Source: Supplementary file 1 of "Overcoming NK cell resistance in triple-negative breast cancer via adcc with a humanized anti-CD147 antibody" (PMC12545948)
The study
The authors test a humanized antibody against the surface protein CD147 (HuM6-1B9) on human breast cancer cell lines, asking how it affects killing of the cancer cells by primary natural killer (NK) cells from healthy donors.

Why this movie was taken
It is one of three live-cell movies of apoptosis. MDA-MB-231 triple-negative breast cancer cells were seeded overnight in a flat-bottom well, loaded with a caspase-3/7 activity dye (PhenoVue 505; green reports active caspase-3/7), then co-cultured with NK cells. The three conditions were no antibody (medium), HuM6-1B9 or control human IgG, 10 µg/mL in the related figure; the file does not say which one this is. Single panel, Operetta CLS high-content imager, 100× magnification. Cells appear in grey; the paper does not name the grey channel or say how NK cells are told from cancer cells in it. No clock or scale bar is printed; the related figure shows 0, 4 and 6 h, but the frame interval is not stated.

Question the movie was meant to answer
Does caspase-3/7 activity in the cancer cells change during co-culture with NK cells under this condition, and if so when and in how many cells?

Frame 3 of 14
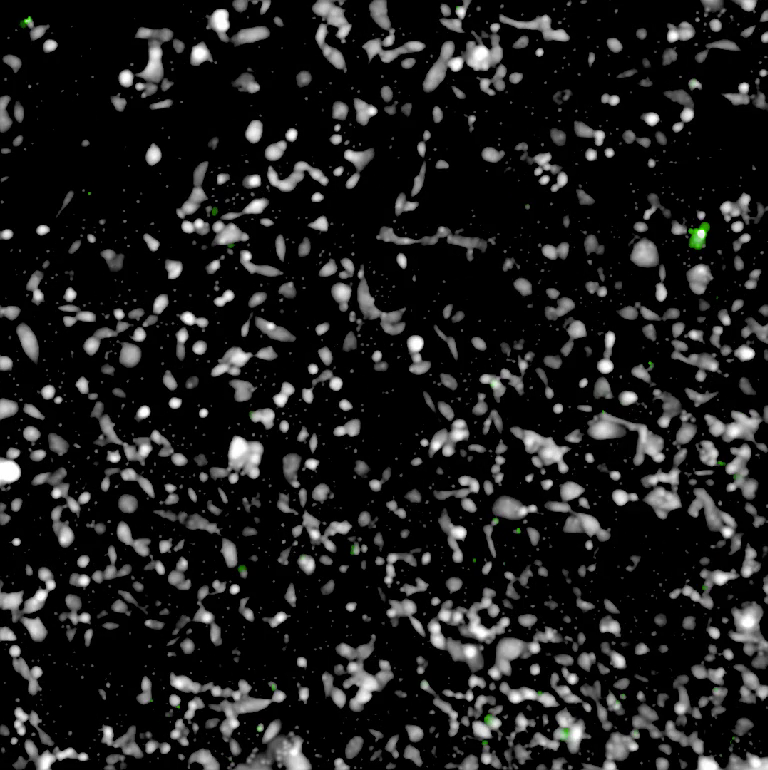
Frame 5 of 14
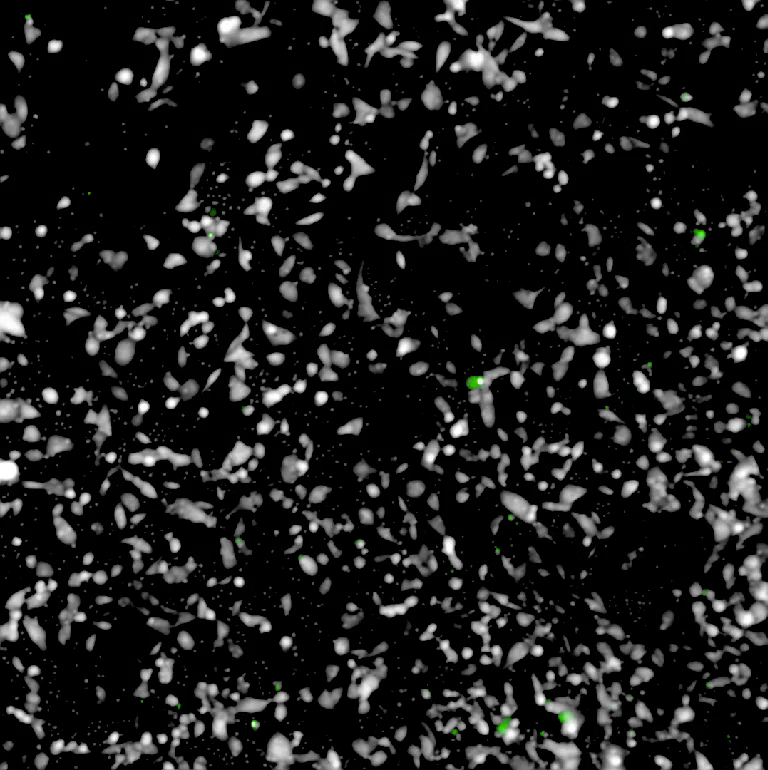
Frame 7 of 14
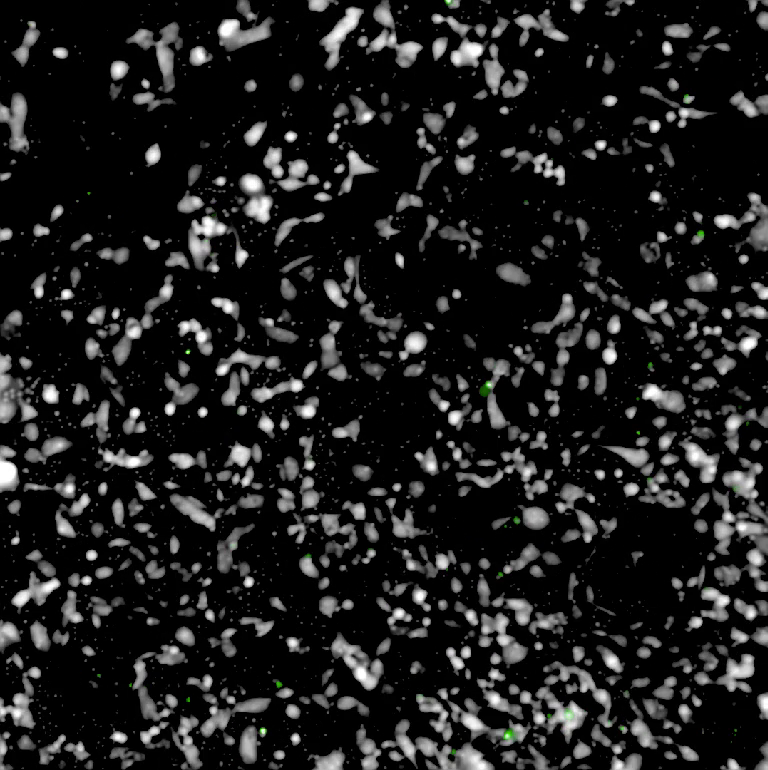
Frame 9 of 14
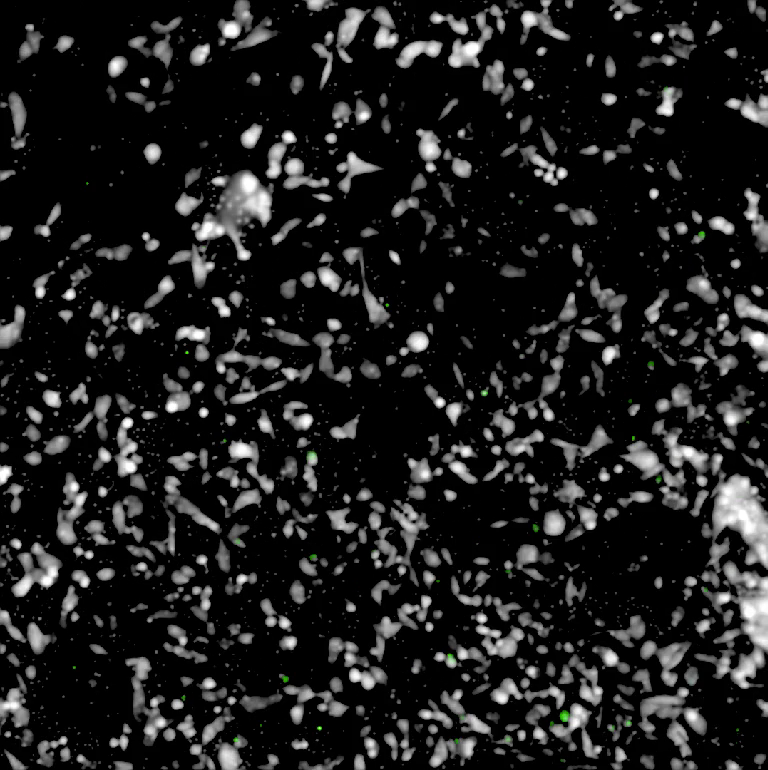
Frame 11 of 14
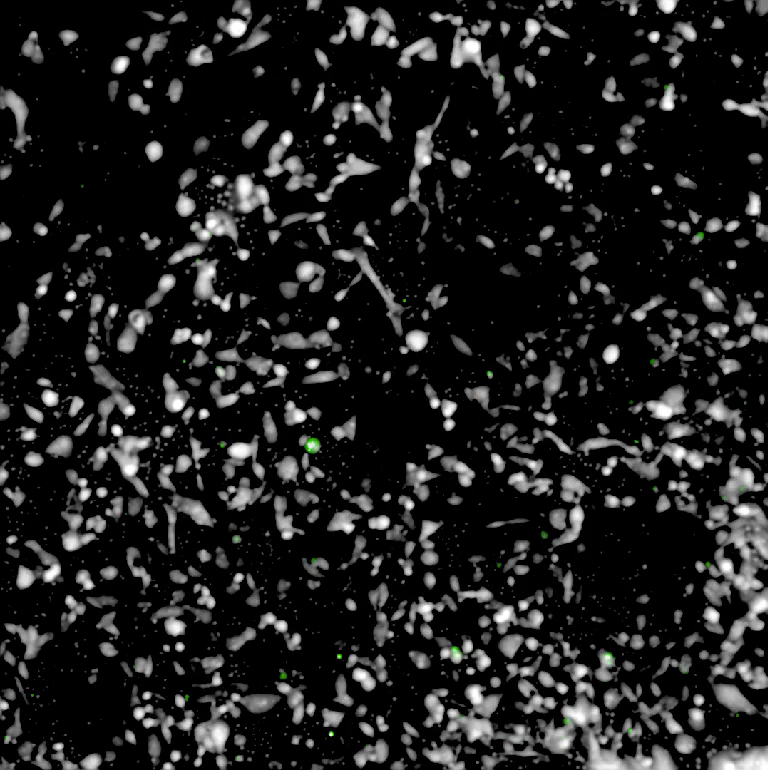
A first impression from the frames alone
Two forms of caspase-positive death: large dye-filled bodies that empty quickly, and compact cores that hold signal. Seen: the lobed body shrinks over frames 3-5, the central body loses its large dim part by frame 8, and the rim of the cell left of centre weakens over frames 10-13. Compact remnants at the first two sites still carry some signal late in the movie. The lower-right cell and one in the lower-edge cluster stay positive around dense cores to frame 13. Known: apoptotic cells can swell and rupture in secondary necrosis or after gasdermin E cleavage by caspase-3 or granzyme B, which would release soluble dye product, while DNA-bound dye stays in condensed nuclei. Inference: balloon and compact forms may be different membrane fates, and possibly different cell types, with small compact ones being NK cells. Focus drift and overlap could imitate some losses.

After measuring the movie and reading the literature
Dying cells' dye-filled blebs fade within hours
Among dying cells in a breast cancer and NK cell co-culture, 29 of 34 large blebs filled with caspase dye lost at least half their signal within two frames (probably one hour), and since most sat beside a dense cell core, balloon and core look more often like parts of one dying cell than two kinds of death.

No membrane-impermeant dye, NK label, gasdermin test or NK-free control was filmed, so leakage, cell type and cause are untested here. What can be tested is whether the emptying is real and whether balloon and compact bodies form two groups.

The emptying is real at all three named sites. The lobed body falls from 33,258 to 3,599 green units over frames 3-7 and leaves a small remnant; the central and left bodies also fade. The proposed contrast is weaker. Two of the stable comparison cells lose most of their signal, one of them with overlapping grey that confuses the reading. One compact cell does last and brighten.

Counts over all three movies help. Large green bodies that are almost invisible in grey have a dense core beside them in 100 of 142 body-frames, against 18.7 expected if placed at random. Of 34 such bodies followed from their peak, 29 lost at least half their signal within two frames, about an hour if frames are 0.5 h apart. Good examples show round blebs and a lit core on one body. I therefore favour one dying cell with two compartments, passing through late apoptosis or secondary necrosis, at about 65%.

The evidence against is substantial. Green in dense material outlasted the fading balloon in only 14 of 24 cases. Five of 34 balloons did not lose half, and 42 of 142 body-frames had no core nearby. Retention did not differ significantly by size, but three-frame data prefer two components, a phase-empty correlation is borderline (p=0.05), and most events are cut off by the movie's start or end. Two separate fates are not excluded.

How the balloons are lost is open. Fifteen of 29 dimmed and shrank together, seven vanished between frames, four shrank first, and only three dimmed first at held size. I withdraw the draft's claim of leakage at constant size. Bleaching or focus loss fits poorly where only one part of a body fades.

Ballooning does not need the antibody: it occurs in the movie that matches the Medium panel, and the paper's own 4 h still shows one balloon pair without comment. The passages read report only counts of green cells as apoptosis. The nearest paper opened already describes large blebs and late rupture with phase imaging and a caspase dye. What remains is a new setting for a known process and a modest warning: green area at one time may mix how many cells die with how far each has gone.

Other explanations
1. Two separate membrane fates, about 20%. For: (455,650) brightens with no balloon seen, two components at +3 frames, and the borderline phase-empty correlation. Against: no retention difference by size at +2 or +3 in any movie (lowest p=0.15), and balloons with cores in the same body. Heavy censoring means it is not excluded.
2. Compact bodies are NK cells and balloons cancer cells: untestable without a label, about 10% as the main account. Some compact remnants sit where ballooned bodies were; small spots with no ancestor cannot be typed.
3. Gasdermin E pores as cause: cannot tell. No measurement here bears on it; secondary necrosis can occur without it.
4. Perforin or NINJ1: cannot tell, not exclusive of 3.
5. Rupture, detachment or engulfment of blebs instead of slow leakage: open. 7 of 29 vanished between frames, 4 shrank first, 15 did both. The lobed body of the main movie shrank at a nearly constant level (98, 114, 106 while area fell 137, 53, 33).
6. Focus, bleaching or overlap: about 5% for the clear multi-bleb examples, whose cores or neighbours do not fade with them; materially higher for the lower-right cell and the left cell's rim.

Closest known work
Nearest: PMC6994697 (opened at passages): quantitative phase imaging with a caspase-3/7 dye and PI; post-apoptotic bodies whose membrane cracks in secondary necrosis with a steep loss of cell mass, and a separate lytic type with persisting large blebs and swelling before rupture. Same: blebbing, low-mass swelling, late loss. Differs: drugs, no NK cells, PI included. It also keeps two death types, which supports rival 1 being possible. Left as new: only the setting (NK co-culture with MDA-MB-231, with and without antibody) and counts of dye-filled blebs fading.
PMC5216131 (opened): caspase-3 cleaves DFNA5/GSDME; blebbing passes to ballooning and secondary necrosis in time-lapse.
PMC8720079 (opened): fully permeable secondary-necrotic cells lose almost all dextran regardless of GSDME; earlier loss ascribed to released blebs, which fits rival 5.
PMC12697764 (opened): secondary necrosis can be GSDME-independent.
PMC12401683 (opened): NINJ1 and content release from apoptotic bodies in macrophages.
PMC6092488 (opened at keywords): NK-induced granzyme and caspase reporters; no matching bleb passage returned.
PMC8297466, PMC8419174 (not opened): drug-induced caspase-3/GSDME pyroptosis in breast cancer cells.

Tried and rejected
- Leak at near-constant size, stated as general in my first draft: withdrawn; 3 of 29. Even the two other3 balloons fell about 30% in area by frame 10.
- My draft's count of bodies with near-zero grey under the green: withdrawn as circular, because pixels were chosen for low grey. The unselected share of green pixels with grey <40 was 0.37-0.81, at least half in 11 of 13.
- Two lifetime classes by size: not supported, not excluded. Including objects from 25 px gave two components in main at both lags, which small spots falling below threshold could produce.
- Core outlasting balloon as a rule: mixed, 14 of 24 and 8 of 13.
- Antibody-specific ballooning: rejected, present in Medium.
- Drift, duplicate frame and clipping checked.

